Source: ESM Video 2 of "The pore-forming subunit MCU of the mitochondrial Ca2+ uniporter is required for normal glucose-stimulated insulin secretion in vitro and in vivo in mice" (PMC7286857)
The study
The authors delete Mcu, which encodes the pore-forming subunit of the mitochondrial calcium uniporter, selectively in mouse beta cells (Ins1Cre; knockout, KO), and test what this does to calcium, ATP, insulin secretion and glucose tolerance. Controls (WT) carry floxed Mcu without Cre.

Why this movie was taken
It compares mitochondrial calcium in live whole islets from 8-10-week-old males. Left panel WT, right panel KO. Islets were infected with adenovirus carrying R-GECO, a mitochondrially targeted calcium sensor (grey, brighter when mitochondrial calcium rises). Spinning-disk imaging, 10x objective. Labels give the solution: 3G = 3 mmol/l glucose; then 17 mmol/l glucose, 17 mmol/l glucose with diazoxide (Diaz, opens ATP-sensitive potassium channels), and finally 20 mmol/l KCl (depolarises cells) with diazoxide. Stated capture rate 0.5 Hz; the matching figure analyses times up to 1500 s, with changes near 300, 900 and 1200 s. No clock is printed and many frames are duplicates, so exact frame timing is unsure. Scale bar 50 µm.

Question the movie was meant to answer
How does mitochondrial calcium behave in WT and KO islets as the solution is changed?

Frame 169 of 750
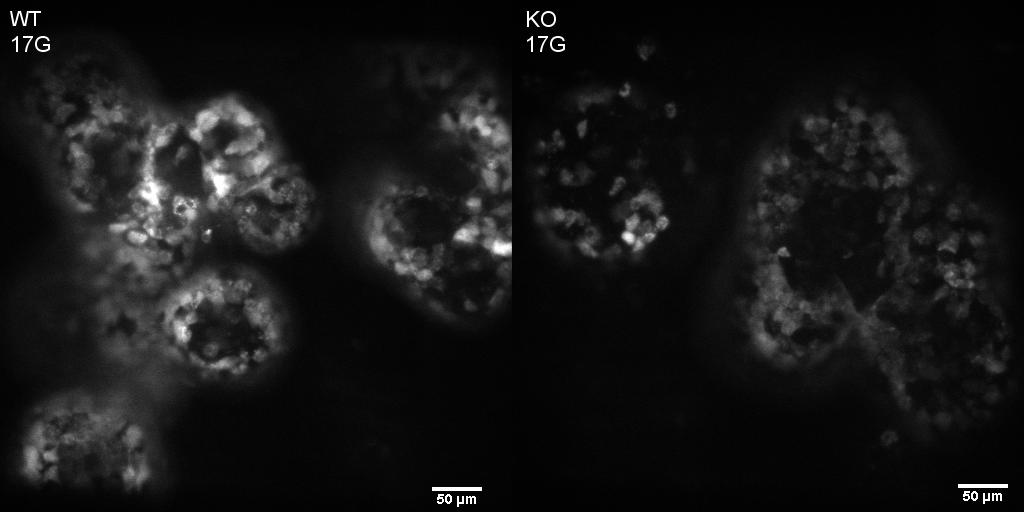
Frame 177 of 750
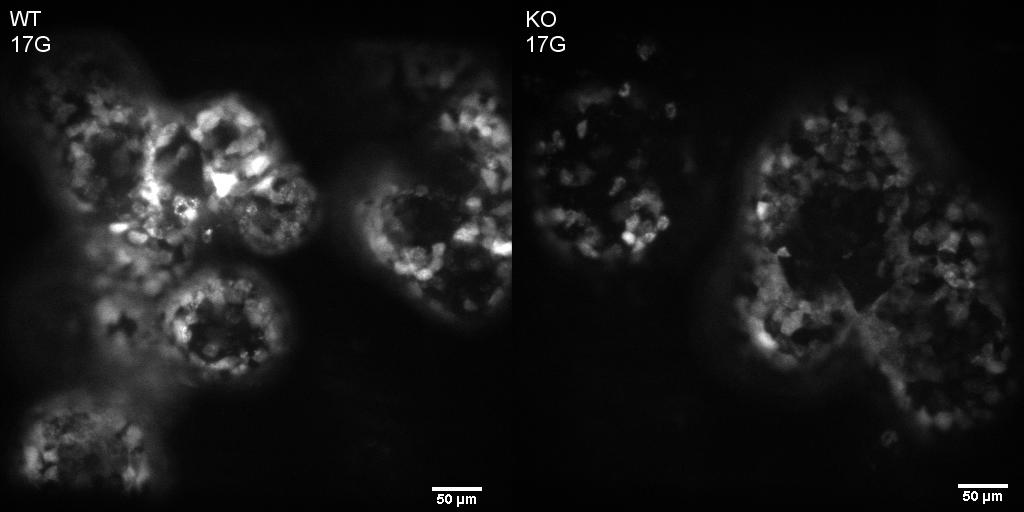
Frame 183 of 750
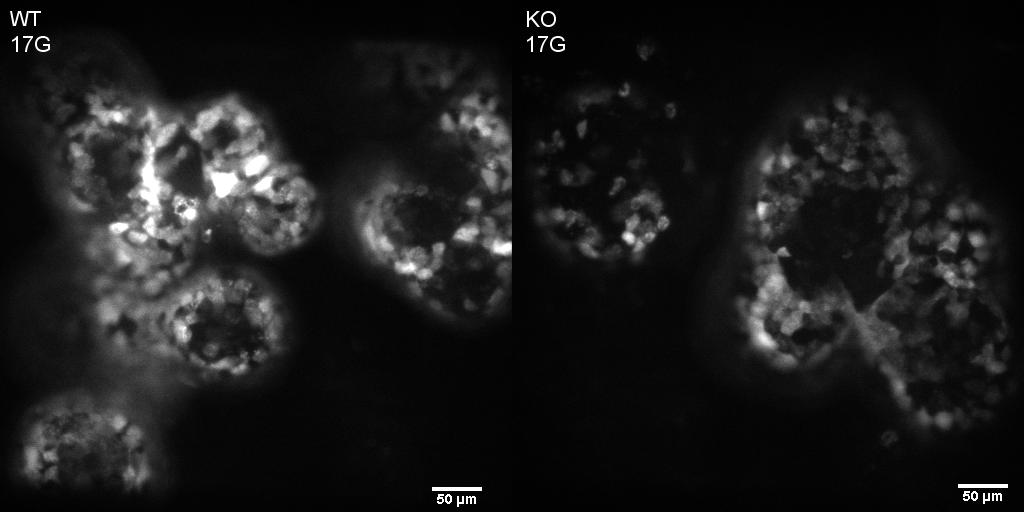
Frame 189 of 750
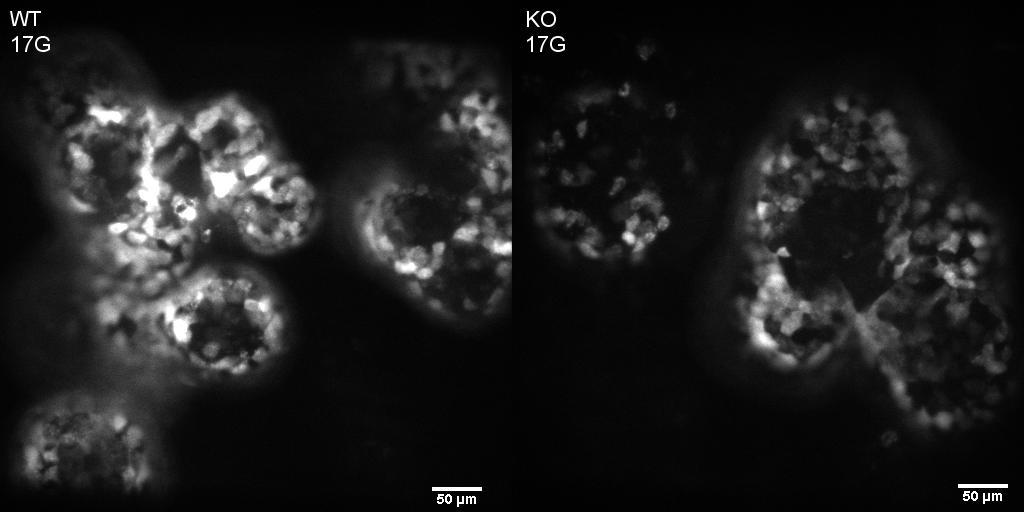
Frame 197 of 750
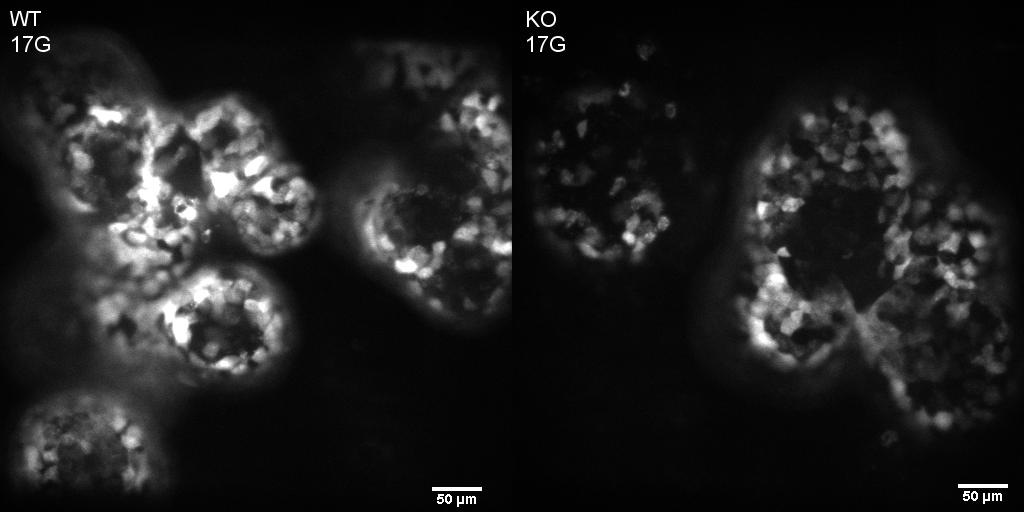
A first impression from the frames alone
Whole groups of Mcu-deleted cells raise the mitochondrial sensor signal in glucose, by a fold similar to WT. Seen: KO cells brighten in contiguous groups. By the notes' estimates, measured just before the rise, the large KO islets gain about twofold, within the WT range, and the smaller islet about 1.5-fold. Established: MCU is the classical route for matrix uptake, so a clear deficit was expected. Inference: the breadth fits scattered non-beta cells poorly. Residual MCU, another uptake route, matrix alkalinisation or partly untargeted sensor remain possible.

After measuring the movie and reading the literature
Mcu-deleted islets still brighten strongly in glucose
In one movie of islets lacking much of the main mitochondrial calcium channel, high glucose still made 127 of 134 measured spots brighten, two of three islets by about as much as controls when measured from just before the rise, but less than controls when measured from the earlier low-glucose period.

Nothing available tests the cause of this rise: there is no MCU stain, uptake blocker, matrix pH control or second mitochondrial movie. What follows separates what is seen from what is inferred.

Seen: the knockout islets do brighten. Of 134 unclipped cell-sized spots in three islets, 127 rise more than 1.3-fold above the pre-rise level, against 102 of 103 control spots. The two larger knockout islets have medians of 2.64 and 2.55, within the control groups' 2.41-3.66; the small islet, 1.97, lies below them all. Drift and focus do not explain this, and one knockout islet stays flat while its neighbour doubles in the same frames. Contiguous onset is significant in only one of three knockout islets.

The claim of a similar fold depends on the baseline. Measured from the end of low glucose, all three knockout islets fall short (1.17-1.64 against 2.04-3.10), because the knockout field first fades to about 54% of its start. Separate islets fade in step, 133 of 134 spots share the fade, and fade hardly predicts rise. I infer a field-wide optical or photophysical loss, making the pre-rise level fairer. Against this, two spots barely fade (one of them clipped), and much of the fade follows the glucose label in knockout but not control, so a uniform biological fall remains possible.

Then I read the paper. Fig. 2d already plots the knockout dip and rise: about 0.68 to 1.24, against 0.91 to 1.55 in control, by eye 1.8- and 1.7-fold. The authors report a smaller area under the curve from three points per genotype and do not mention fold. They do state that MCU protein falls only 50-60% and that influx is not completely abolished. Dissociated knockout cells show a plain deficit from a flat baseline, which speaks against normal uptake. A persisting rise is therefore in the paper; what remains is a caution about the whole-islet baseline.

Inferred: residual uniporter is the simplest route, since the rise falls in the same frame window as a larger cytosolic rise. But the sensor reverses only about 60% in diazoxide and barely answers KCl in both genotypes, unlike cytosolic calcium in other islets. That argues against simple sensor leakage and leaves matrix pH or slow efflux open. Earlier silencing in beta cells gave a clear deficit; MCU-defective worms and acinar cells keep small responses.

Needed: MCU staining of imaged cells, a blocker, a matrix pH sensor, and many islets on a stable baseline.

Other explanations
1. Matrix pH or another glucose-linked non-calcium change (~0.2, may add). FOR: median diazoxide reversal only 0.61 WT and 0.56 KO, against 0.92-1.00 KO and 0.74-1.01 WT in cytosol; KCl changes the sensor 1.00-1.13-fold in KO and 1.01-1.05-fold in WT, cytosol 1.4-2.1-fold. AGAINST: onset follows the cytosolic rise, not the label at frame 61; different islets; slow matrix efflux or the short KCl exposure could do the same. No pH test.
2. MCU-independent uptake (~0.08). FOR: authors mention ryanodine receptors, rapid mode, reverse NCLX. AGAINST: residual MCU; blunted dissociated cells; no test of route.
3. Untargeted sensor in cytosol (~0.08). FOR: 10x cannot resolve mitochondria. AGAINST: weak KCl and diazoxide behaviour.
4. Non-beta or non-recombined cells alone (~0.07). AGAINST: 104 of 105 spots rise in the two large KO islets. FOR: no reporter, so poor recombination in these islets remains open.
5. Sensor near saturation hiding a real deficit (~0.15, compatible with the leading view). No calibration.
6. Illumination, focus or display as cause of the rise (<0.03). AGAINST: one KO islet is flat while its neighbour doubles in the same frames.
ABOUT THE FADE: shared optical/photophysical loss (~0.65). FOR: step-locked across separate islets; 133 of 134 KO spots fade below 0.8; little link between fade and rise (Spearman 0.19); the KO cytosol dips no more than about 9% before its rise. AGAINST: two bright or dim KO spots barely fade (one clipped; the other 45.8 to 37.6), the fade continues after the 17G label in KO but not WT, so a uniform glucose-driven fall is not excluded.

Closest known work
Nearest: PMC7286857 (source; opened). Same: KO rise plotted, residual influx stated. Left as new: only the unremarked point that the KO/WT gap in the whole-islet data depends on the baseline, from one movie and an eye reading of Fig. 2d.
PMC3400633 (opened): >80% MCU silencing in single mouse beta cells substantially impairs depolarisation-evoked matrix calcium; differs: single cells, voltage-driven, clear deficit.
PMC7696937 (opened): MCU-defective worms keep normal small matrix oscillations but large evoked rises are reduced; similar persistence, different tissue.
PMC7349284 (opened): MCU-null acinar cells keep a drastically reduced but resolvable response to CCK and none to a bile acid; smaller than here.
PMC8163986 (opened): MICU2 loss lowers beta-cell matrix calcium; other subunit.
PMC3586699 (opened): R-GECO1 reversible photoactivation and multi-state photobleaching; relevant to the fade.
PMC9265474 (opened, review): does not raise the point in passages read.

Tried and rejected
Rejected as cause of the rise: drift and focus, lamp recovery, WT clipping making a false match (unclipped spots). Rejected reading: a general wave of contiguous activation in KO; clustering holds in 1 of 3 KO islets. Rejected: 'all KO islets match WT'; only 2 of 3 do, and none from the 3G end. Discarded: WT whole-panel trace in a check (mask caught labels), replaced; a check returned nothing, rerun as; scale-bar brightness is no illumination control because overlays are drawn on.

